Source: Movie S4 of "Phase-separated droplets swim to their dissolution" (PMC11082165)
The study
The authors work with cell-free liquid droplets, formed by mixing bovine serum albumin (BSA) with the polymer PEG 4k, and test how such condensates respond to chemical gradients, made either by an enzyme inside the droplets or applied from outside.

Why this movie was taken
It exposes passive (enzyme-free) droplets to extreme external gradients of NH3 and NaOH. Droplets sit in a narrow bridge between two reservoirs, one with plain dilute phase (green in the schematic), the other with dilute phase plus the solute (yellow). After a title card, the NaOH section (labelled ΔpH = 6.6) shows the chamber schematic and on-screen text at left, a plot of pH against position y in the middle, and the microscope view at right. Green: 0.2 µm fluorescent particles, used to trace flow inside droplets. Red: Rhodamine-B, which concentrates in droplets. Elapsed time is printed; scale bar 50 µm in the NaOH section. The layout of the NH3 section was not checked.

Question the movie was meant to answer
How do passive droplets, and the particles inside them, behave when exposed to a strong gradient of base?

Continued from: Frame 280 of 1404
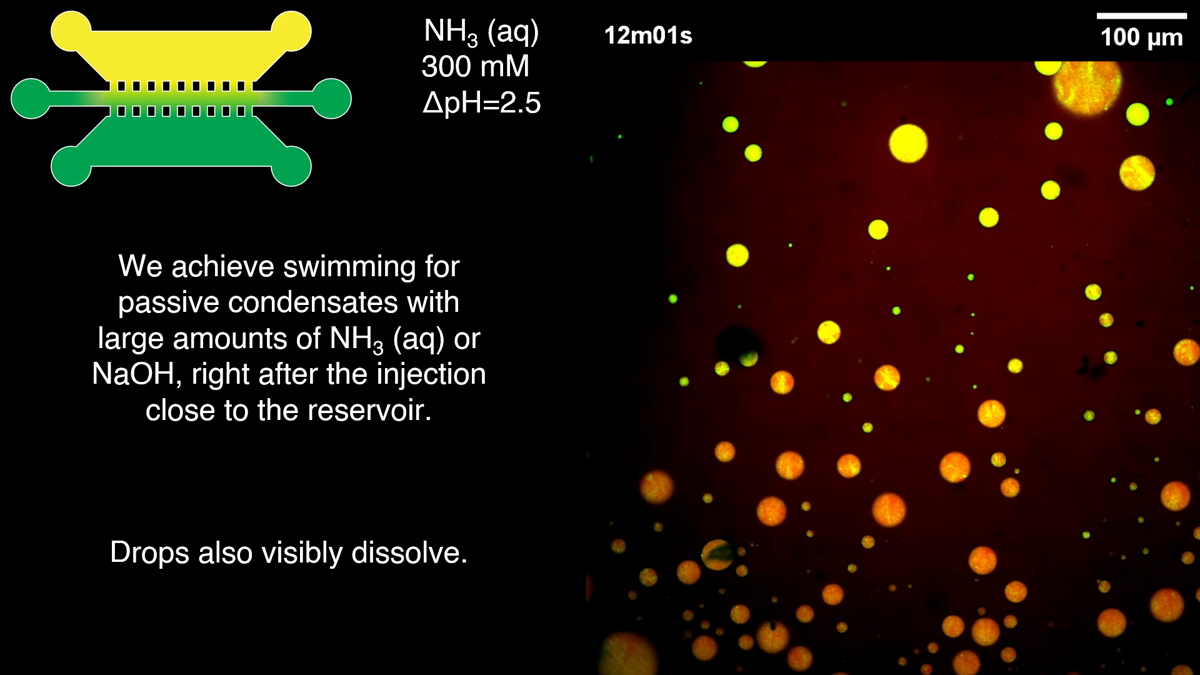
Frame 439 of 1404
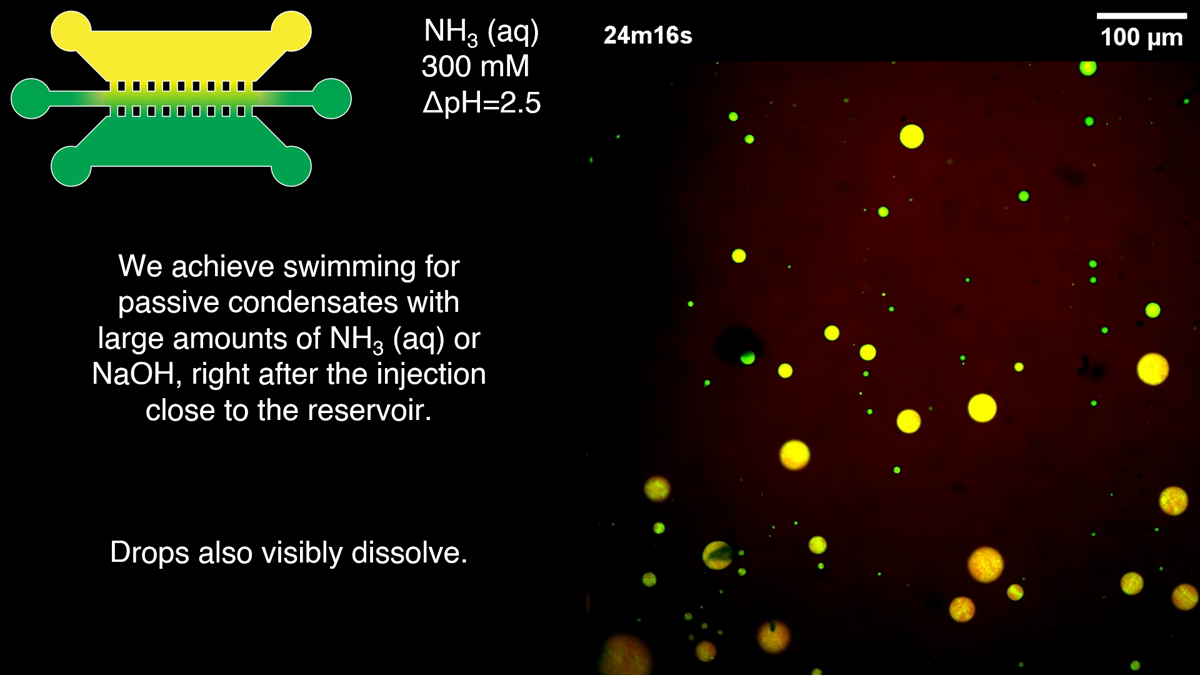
Dissolution has now overtaken swimming across most of the field. The largest droplet leaves toward the presumed source by 14 min, so its fate is unknown. The stalled second-largest, though, has shrunk from about 43 to 27 µm across, roughly three-quarters of its volume, while staying nearly in place. It stays bright in Rhodamine-B as it shrinks, near the limit of the display. Far-side droplets whose dye is not saturated also shrink with little dye change while tracer brightens up to twofold. BSA probably takes its share of dye with it, leaving the trapped particles more concentrated. Only remnants below about 12 µm dim clearly in Rhodamine-B, partly perhaps because they are thin. Shrinkage reaching the far side fits spreading base.

Mid-field droplets follow a shared sequence: they climb and often fuse, then become tracer-rich, slow and shrink. One such droplet advances about 20, 15, then 8 µm over successive two-minute intervals, while a nearby fused droplet has hardly moved since 18 min. Probably the NH3 gradient is flattening as base fills the bridge, and smaller radii slow them further. Base thus appears to drive motion through its gradient but dissolve BSA through its local level.

Small tracer-dense remnants persist, probably because the particles cannot dissolve. Strong tracer signal may hide internal streaks, so a uniform interior does not prove circulation has stopped.

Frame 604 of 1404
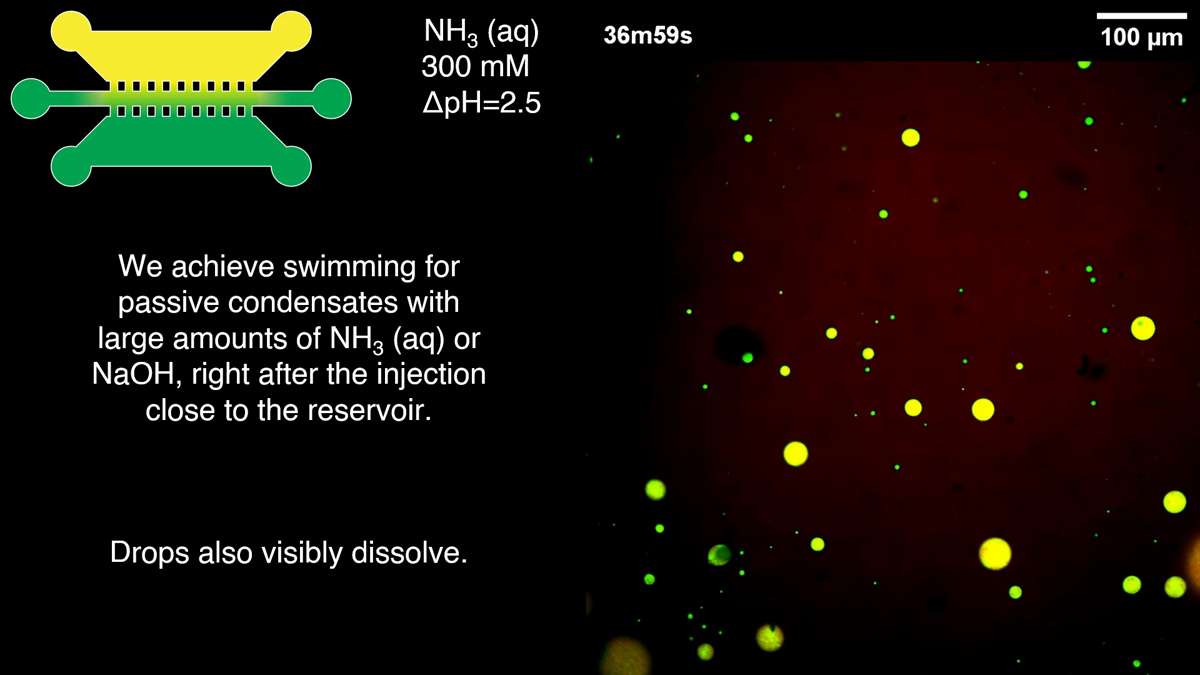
Swimming has nearly run down among the smaller droplets while dissolution continues, separating the two effects further. The fastest of those in the field, on one flank, advances about 16, 11, 6, 8 and 4 µm over successive two-minute intervals and then stops, while narrowing from about 35 to 27 µm. A mid-field droplet barely moves yet shrinks from about 32 to 25 µm, losing roughly half its volume. This fits a flattening gradient under a still-rising or sustained base level, although smaller radius also slows swimming.

The flank droplet fuses with a tracer-rich neighbour by 35 min, so its interface is still liquid. It also slides over a small dark mark fixed to the chamber; the spot that seems to sit inside it afterwards stays at that place and says nothing about internal mixing. With tracer now near saturation, the interior no longer reports whether circulation continues.

Farther back, two droplets fuse into one of about 39 µm that then shrinks to about 36 µm. Its tracer brightens while Rhodamine-B holds steady, so far-side droplets are also losing BSA around trapped particles. A much larger droplet now entering at the field edge still has little tracer relative to dye, as expected if large droplets have lost the smallest fraction of their volume.

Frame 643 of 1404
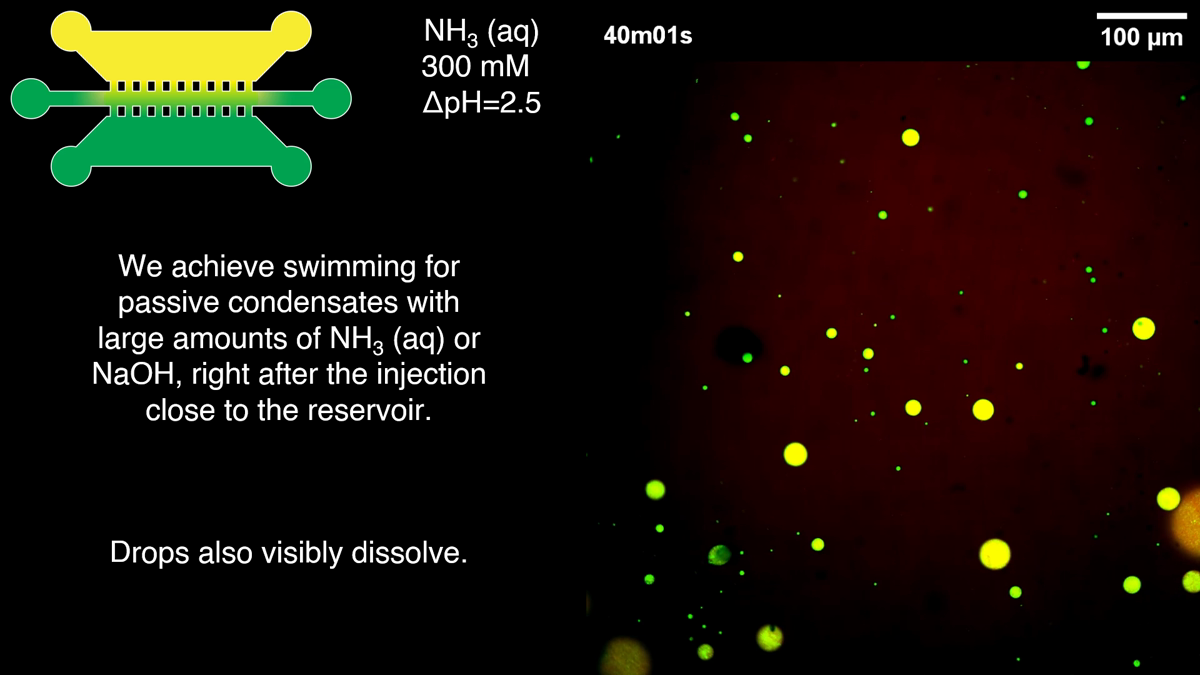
The NH3 gradient still carries enough difference to drive a large droplet, even though most smaller ones have stopped. The dye-rich droplet entering at the field edge, apparently about 80 µm across, advances roughly 40 µm toward the presumed source in three minutes (about 0.2 µm/s). The early leader, of similar size, reached 0.7-0.8 µm/s, so the gradient has probably weakened but not vanished.

The newcomer also appears to move its neighbours: one ahead is displaced several micrometres sideways, while one behind shifts nearly 20 µm in toward its wake. This again fits outer flow around a swimmer, since droplets farther away stay put.

The flank droplet stays where it stopped, and it and the mid-field droplets narrow by only 1-2 µm over the whole interval, so dissolution is slow here. Their interiors are too uniformly bright in tracer to show whether any flow remains.

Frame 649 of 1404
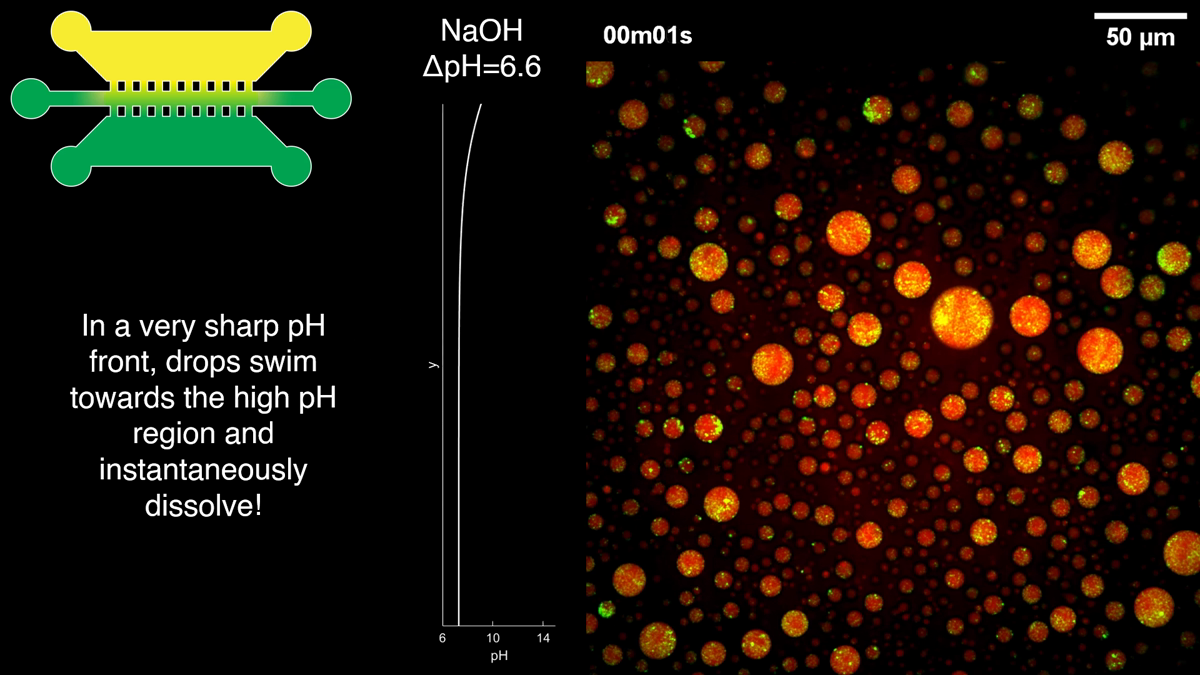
The experiment restarts with a fresh droplet population facing NaOH, so these droplets do not continue the NH3 story, which ended with its small remnants still undissolved at 40 min. At 1 s the BSA-rich phase is densely dispersed in round droplets, from a few micrometres to about 35 µm across, rich in Rhodamine-B even near the presumed base side. Neither swimming nor dissolution has visibly begun.

The plotted pH is about 7.3 across most of the field and rises to about 9 only at the reservoir end, so most droplets have yet to meet the base. NaOH is a strong base, and titratable groups on BSA and any buffer probably consume incoming hydroxide, which would keep the advancing front sharp. The on-screen prediction of swimming followed by instantaneous dissolution remains to be tested.

Tracer particles now resolve as separate points, which should make internal flow easier to follow, but some already cluster at droplet edges. Such clusters alone will not show circulation.

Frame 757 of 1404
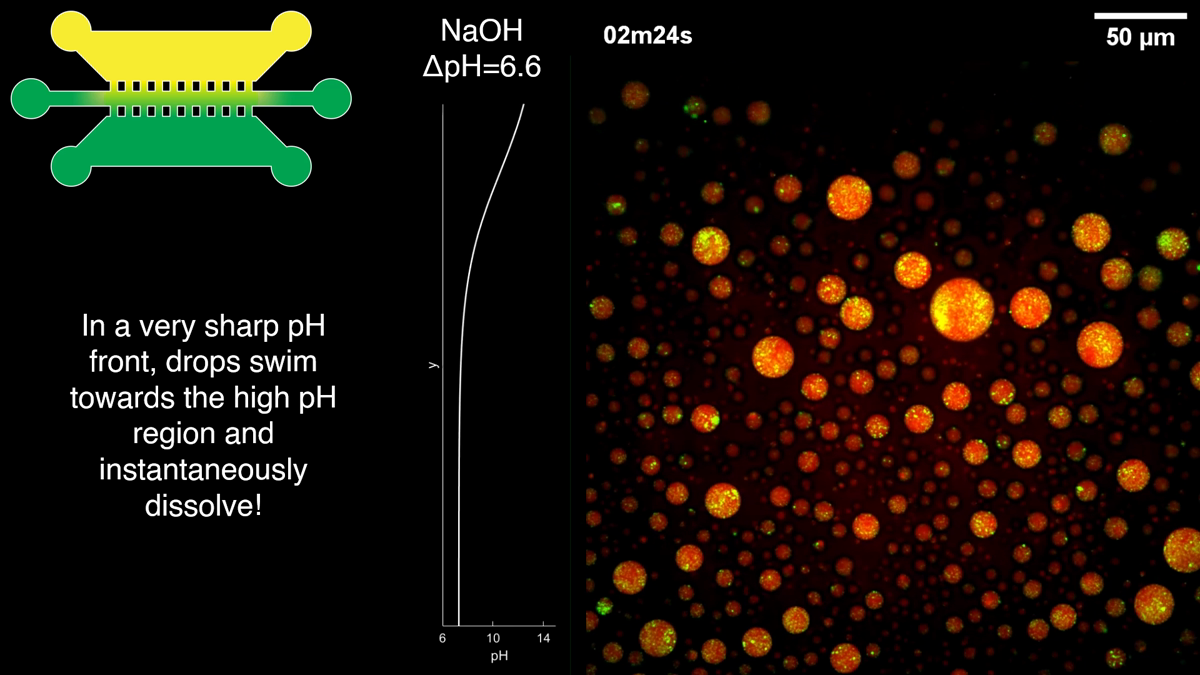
As the NaOH front enters, the most exposed droplets swim toward the base and leap out of view. Several near the base edge creep at first and then launch: one that is still almost full size at 2 min covers about 12 µm in the 4 s before 2 min 20 s and is only a sliver at the field edge by 2 min 24 s. These droplets therefore disappear by swimming away, still rich in Rhodamine-B, and dissolution inside the field is not yet clear.

A droplet about 25 µm across, farther back, advances roughly 20 µm by 2 min 24 s, accelerating from a near standstill to about 0.4 µm/s. The largest, deeper in the field, moves only 4-5 µm and far-side droplets barely move, so position in the gradient outweighs radius here. The graded response argues against uniform drift and fits local Marangoni propulsion, but tracer patterns do not resolve the internal flow.

The plotted pH at the base end rises from about 9 to 12.5, the range in which BSA should be losing lysine and tyrosine protons. Launch on the front's arrival suggests that interfacial tension changes steeply there, although tension is not measured.

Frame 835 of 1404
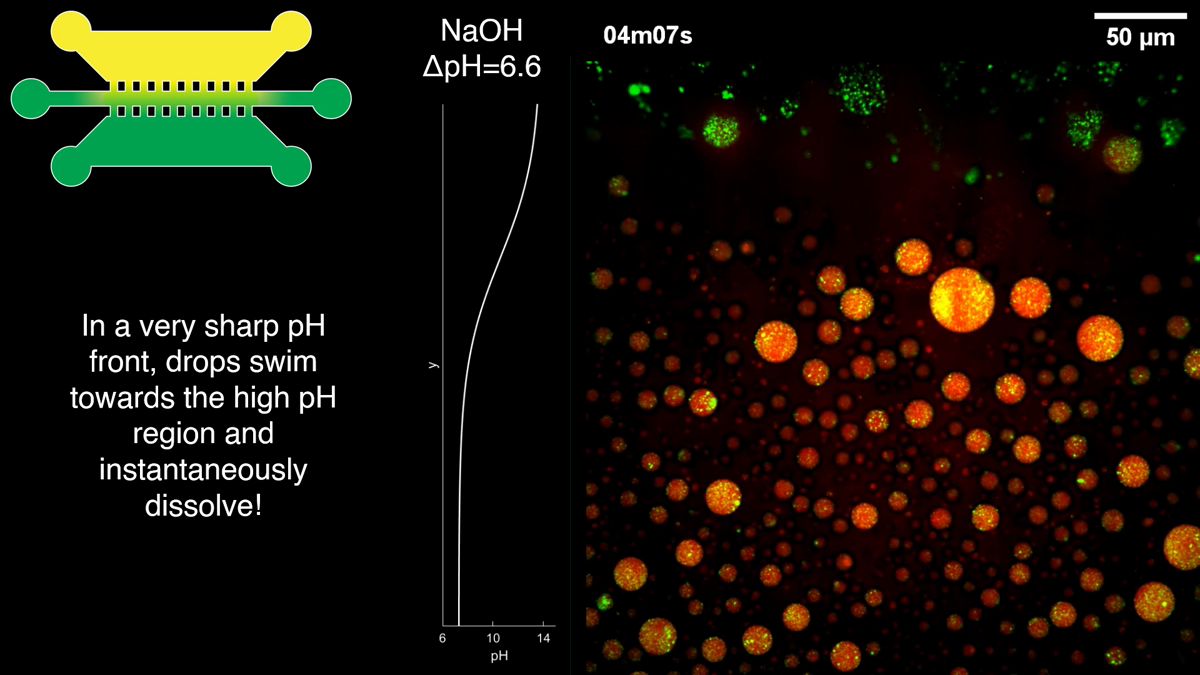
The NaOH front makes droplets leap toward the base and then lose their liquid identity almost at once. The leading droplet, about 25 µm across, creeps at about 0.5-0.7 µm/s until 2 min 54 s, then covers about 40 µm in 9 s (over 4 µm/s). Between 2 min 59 s and 3 min 15 s it loses nearly all its Rhodamine-B, leaving a droplet-sized tracer cloud that then stays put. A second, about 20 µm across and farther back, creeps until about 3 min 26 s, covers about 45 µm in 9 s and fades likewise, so launch follows the front's arrival. Droplets that reach the field's base edge earlier also turn from dye-rich to tracer clouds within about 20 s.

During both sprints tracer gathers at the rear edge, as expected if Marangoni stress sweeps the surface backward. The largest droplet, still behind the front, advances only about 5 µm, yet a faint tracer-poor band along the gradient direction comes and goes inside it, so circulation may start before fast swimming does. Motion stops with dye loss, probably because the interface driving it disappears. A faint Rhodamine-B haze nearby suggests contents released into the dilute phase.

The clouds can persist for 50 s, so the particles do not disperse at once with the protein; they are perhaps held by viscous or gelled residue.

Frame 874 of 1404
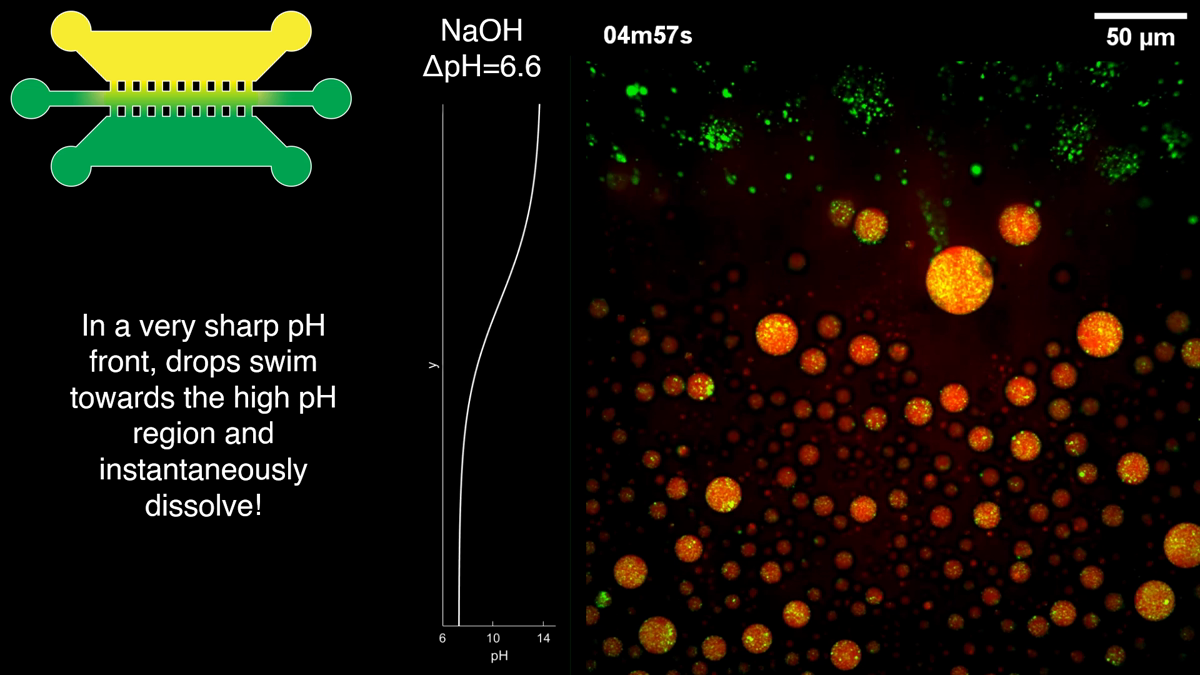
The NaOH front triggers droplets almost like a switch. One just ahead of the largest creeps at about 1 µm/s, then leaps about 35 µm in 8 s (over 4 µm/s), stops and loses most of its Rhodamine-B within another 11 s. Two mid-sized droplets make similar leaps in the final 7 s, still rich in dye. If the plot aligns with the field, launches begin near pH 10-11, where lysines and tyrosines typically lose protons, so BSA charge probably rises steeply there.

The largest advances only about 10 µm, though it lies level with one of the leapers. Adhesion or confinement may restrain it, since its interface still seems active: its tracer patch disperses, and the dissolved droplet's tracer cloud stretches backward into a streak reaching its front. Surface-driven inflow would do this, making it act partly as a pump. Dye-rich specks briefly arc behind it, perhaps swept droplets or recondensed BSA.

The stretching shows that this residue deforms readily, weakening my gel suggestion.

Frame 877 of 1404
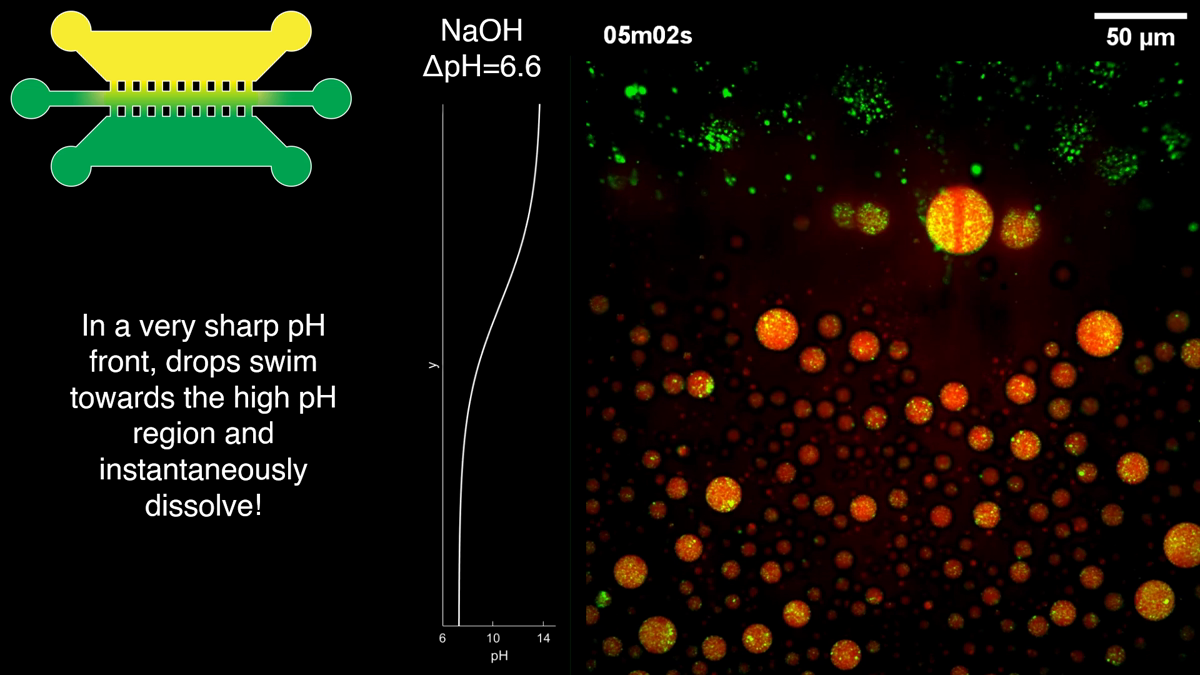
The largest droplet finally launches, covering about 32 µm in 5 s (over 6 µm/s) without shrinking. Any pinning was therefore temporary, so my adhesion idea must give way at least partly to a delayed launch. It is about as fast as the leaps of droplets half its width, which peak at roughly 6-7 µm/s, so radius does not clearly set the leap speed here. The steepness of the front, or tension changing across only part of a large surface, may limit it.

Its interior now carries a dye-rich, tracer-poor band along the whole travel axis. Base-lowered tension at the front would sweep the surface rearward, and the return flow would then inject particle-poor liquid from near the surface forward along the axis. This is the clearest circulation pattern so far in NaOH, although an unseen fusion could have supplied that liquid. Outside, the dissolved neighbour's tracer now lies along one flank and in the wake, as expected from rearward surface flow.

The two earlier leapers stop and lose Rhodamine-B into a faint halo, one more completely than the other. Droplets behind the front advance only a few micrometres, apart from one small droplet, so the launch remains local.

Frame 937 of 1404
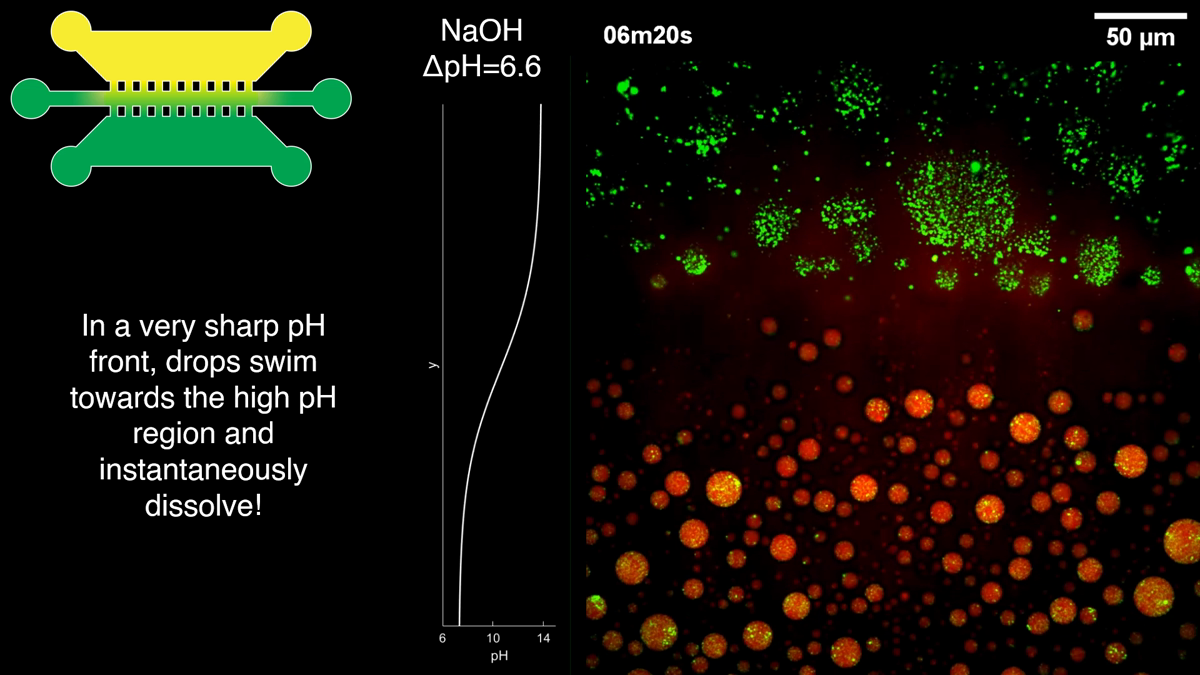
NaOH is now clearing the BSA-rich phase row by row: droplets wait ahead of the front, leap into it and dissolve. Two of similar size level with each other cover about 55 µm in 16 s and 31 µm in 8 s, the second launching about 20 s later, so the front probably arrives unevenly. Within about 12-20 s of those leaps, both stop and lose most of their Rhodamine-B. Larger droplets leave a gap in which mainly small ones lag, so very small droplets do swim more slowly, while far-side droplets hardly move.

The largest droplet halts and loses most of its dye within about 30 s. It does not shrink: its tracer cloud swells from about 37 to 60 µm. Unlike the NH3 droplets, it probably crosses into the one-phase region throughout, so charged BSA swells and mixes with PEG; slumping without interfacial tension, or particle diffusion, could also widen the cloud. This further weakens my gel idea.

Later residues stop progressively farther from the base, tracking the advancing front, and a Rhodamine-B haze among them fits released contents.

